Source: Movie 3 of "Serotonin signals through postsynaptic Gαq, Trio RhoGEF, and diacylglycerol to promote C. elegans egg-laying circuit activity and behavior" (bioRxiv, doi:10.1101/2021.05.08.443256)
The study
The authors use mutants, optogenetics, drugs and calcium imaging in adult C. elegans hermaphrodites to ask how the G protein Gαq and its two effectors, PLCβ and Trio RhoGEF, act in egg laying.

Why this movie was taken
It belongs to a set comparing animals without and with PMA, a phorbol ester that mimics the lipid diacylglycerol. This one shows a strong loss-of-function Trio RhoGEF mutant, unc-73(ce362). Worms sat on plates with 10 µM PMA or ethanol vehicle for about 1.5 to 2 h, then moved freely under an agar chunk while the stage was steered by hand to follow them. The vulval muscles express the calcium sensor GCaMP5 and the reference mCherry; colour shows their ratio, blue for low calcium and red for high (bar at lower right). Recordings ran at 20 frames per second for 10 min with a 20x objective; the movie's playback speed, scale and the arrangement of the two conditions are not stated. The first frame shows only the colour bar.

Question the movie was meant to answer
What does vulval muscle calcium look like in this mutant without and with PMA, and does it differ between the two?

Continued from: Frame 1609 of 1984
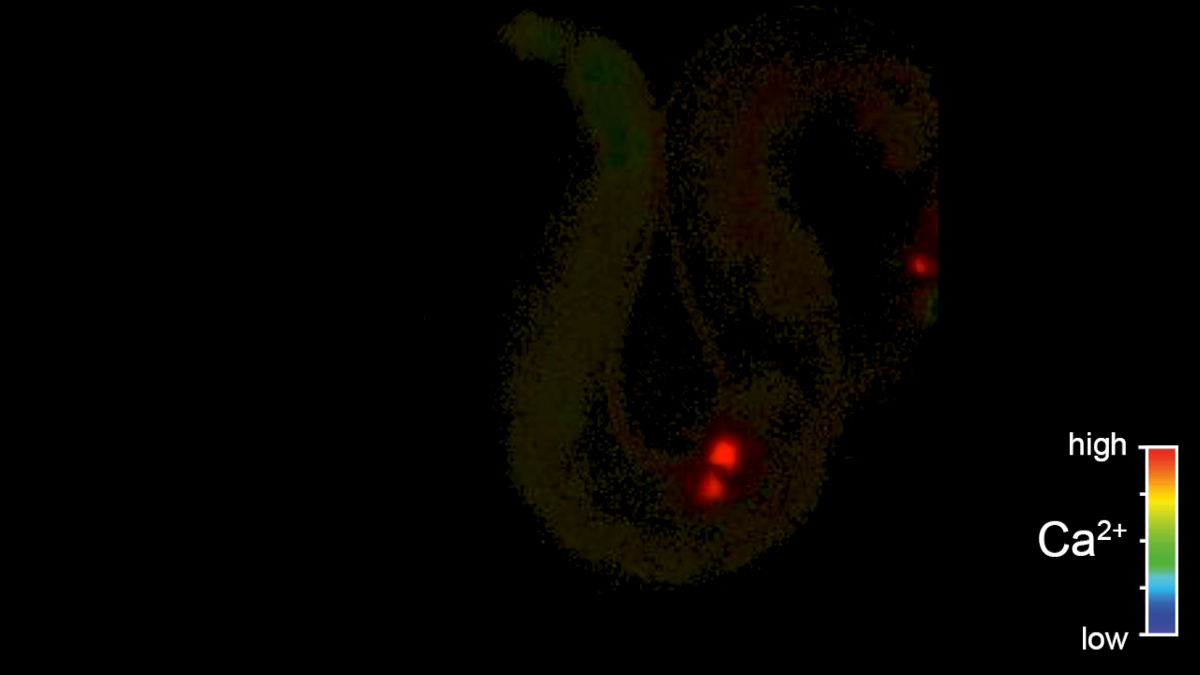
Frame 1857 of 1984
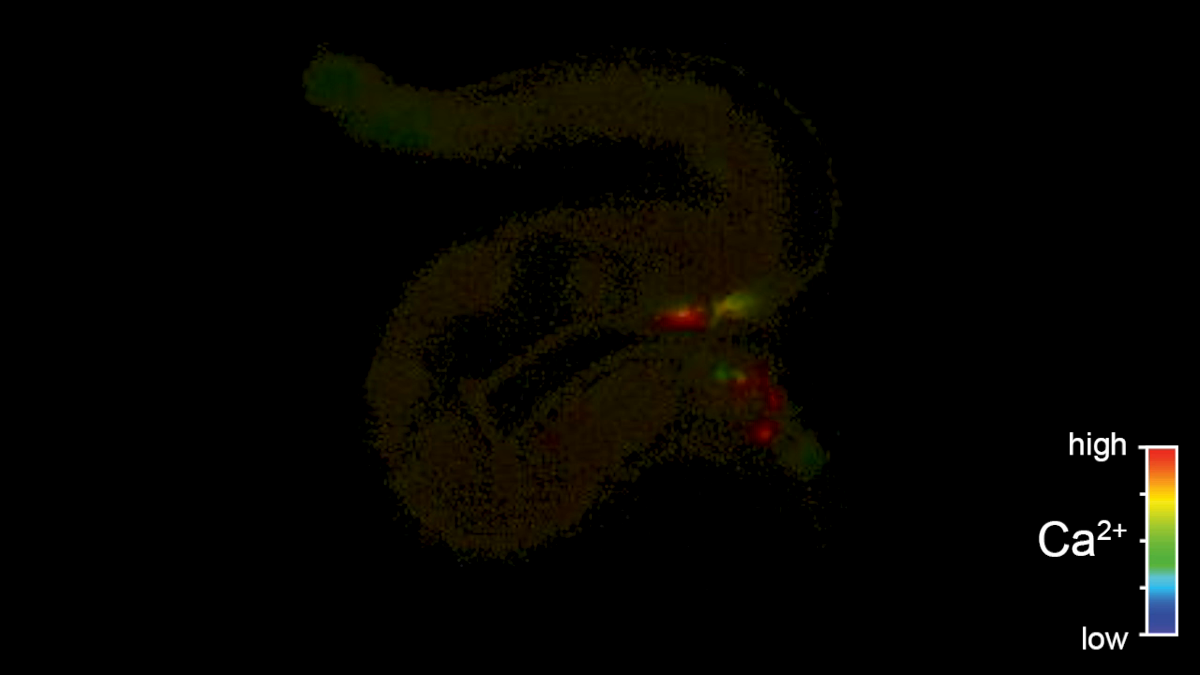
The PMA-treated mutant's strong transient ends unevenly. The vulval muscle group farther from the high-ratio cluster falls to about 0.6 of the GCaMP5/mCherry scale, while the group nearer the cluster stays above 0.9. Both lose the brightness gained in the surge and become longer, as relaxing muscles would. Calcium clearance probably overtakes entry in one group first, leaving the other partly excited or with a raised resting level, and it is the same group that was higher at the start of this recording. No egg is visible.

The fall begins with the vulva in the concave bend. As the vulva passes to the convex side, the lower group partly recovers, to about 0.8, without brightening strongly, and then sinks again before the end. Calcium may therefore still vary with body posture, but the bend does not set off a second strong transient, and changing curvature could contribute.

The body first continues toward the end away from the cluster, then changes direction and slides past the convex apex with the cluster end leading. With the captioned orientation this would be a switch from reversing to forward crawling.

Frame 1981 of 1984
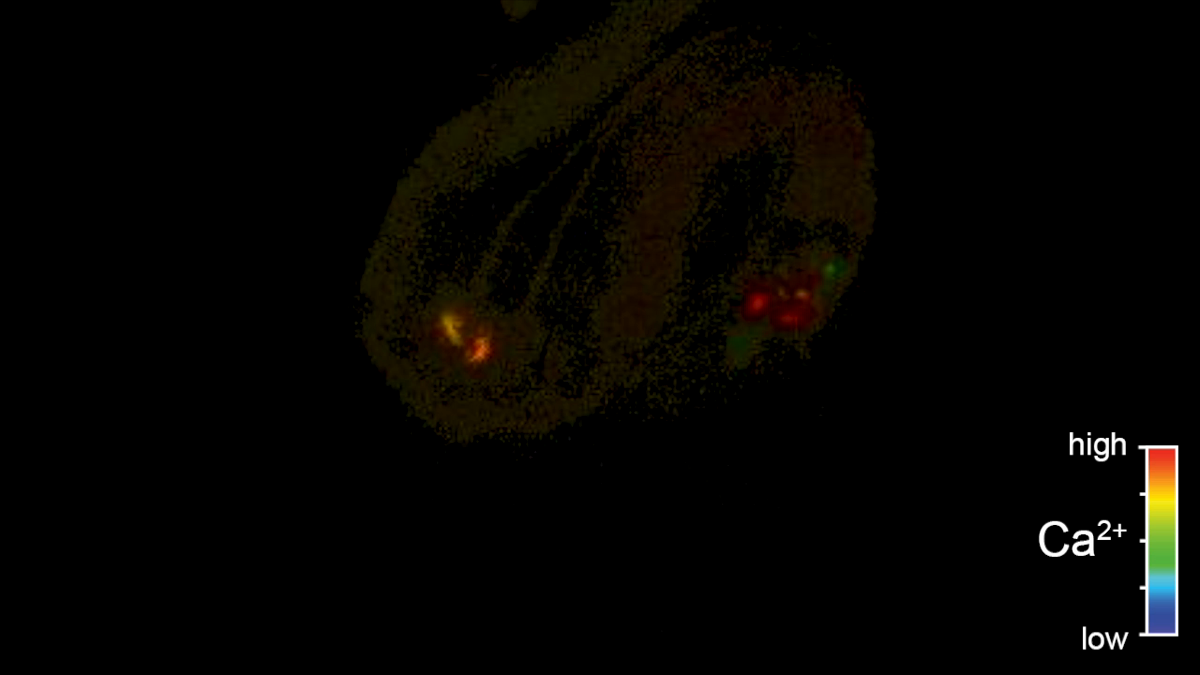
The PMA-treated mutant's vulval muscles finish with a modest, mainly one-sided calcium rise. The group nearer the cluster stays at about 0.9 of the GCaMP5/mCherry scale throughout, while the other sinks to about 0.55, climbs quickly to nearly 0.9 late in the interval, and has begun to fall by the end. Both stay far dimmer than in the earlier surge, so this looks more like a twitch in the lagging group than another strong transient. Input to that group, or electrical spread from its excited neighbour, could bring it past threshold. The muscles are compact, but the bend also shortens this region, so contraction is uncertain.

The cluster end leads, the other end is drawn along the body's path, and the vulva moves into a concave bend where the rise occurs. That fits the wild-type timing of twitches near ventral contraction [PMC5142809], so PMA may be letting muscles respond again to motor input during locomotion.

Repeated excitation here, against silence in the untreated animal, suggests that activating diacylglycerol targets can excite these muscles despite strongly reduced Trio signalling. With one animal each and no visible egg, frequency, site of action and rescue of laying remain unproven.

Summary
Vulval muscles contract when HSN, VC, motor neuron and stretch inputs bring them to threshold. Gαq supports this through Trio and through PLCβ, which makes diacylglycerol. PMA mimics diacylglycerol, so it tests the lipid arm when Trio-to-Rho signalling is weak. Times are frame numbers, because playback speed is unknown.

In the untreated mutant (93–989), both muscle groups held steady at about 0.4 to 0.5 of the GCaMP5/mCherry scale, with no transient, and the body stayed still. The PMA-treated mutant began unequal, at about 0.7 and 0.5 (1085), and both groups drifted to about 0.8 by 1333 without contracting. One group then fired alone (from 1361), and both surged together to saturation (about 1513), moving apart and then becoming compact. This was still strong at 1609. One group fell to about 0.6 by 1690 while the other stayed high. A weaker, mainly one-sided rise peaked near 1961. This animal also crawled and changed direction.

PMA therefore probably raised transmitter release, muscle excitability or both, while the untreated muscles stayed below threshold. No egg was seen being laid.

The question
Without PMA, the mutant's vulval muscles look quiet, with steady and closely similar calcium in both groups (337, 585, 833, 989). With PMA, calcium is higher and changes repeatedly: a slow rise (1333), a one-sided transient (from 1361), one strong shared transient (about 1513–1609), an uneven fall (by 1857) and a twitch-like rise (about 1961). The two animals clearly differ.

The movie answers the question clearly for these two animals but only partly for the genotype. There is one worm per condition, the excerpts are short, and the untreated one could be in an ordinary inactive phase, although the untreated wild type in this set shows several transients in an excerpt of similar length. Activity despite weak Trio signalling suggests that diacylglycerol targets can act downstream of Trio or in parallel with it. Neither the site of action nor rescued egg laying is shown.

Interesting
1. The PMA-treated animal's muscle groups were often unequal: the group nearer the high-ratio cluster was higher at the start and end (1085, 1857), yet the other fired first (1361). This could mean uneven excitability, synaptic input or clearance. The inequality is fairly sure, its cause is not, and focus could contribute. By the caption's starting orientation the cluster-side group is anterior, but this is unconfirmed. Test: image many PMA-treated worms with each group marked and HSN or VC neurons silenced.

2. The PMA-treated animal crawled, and calcium changed with the bends: a slow rise toward the convex side (1333), a surge that began there (about 1513), and a twitch-like rise in a concave bend (about 1961). In wild type, twitches peak near ventral contraction and egg-laying transients start somewhat earlier [PMC5142809], so PMA may restore both locomotion and muscle responses to it. Movement is sure; the link is tentative. Test: track curvature with calcium, and immobilise PMA-treated worms.

3. The PMA-treated animal had a high-ratio cluster near one end. A similar cluster appears in the set's other PMA-treated worms and in untreated wild type, so it does not require PMA or the mutation. It is probably sensor-expressing neurons or muscles, but which cells, and whether head or tail, is unsure. Test: image single channels with transmitted light and a head marker.

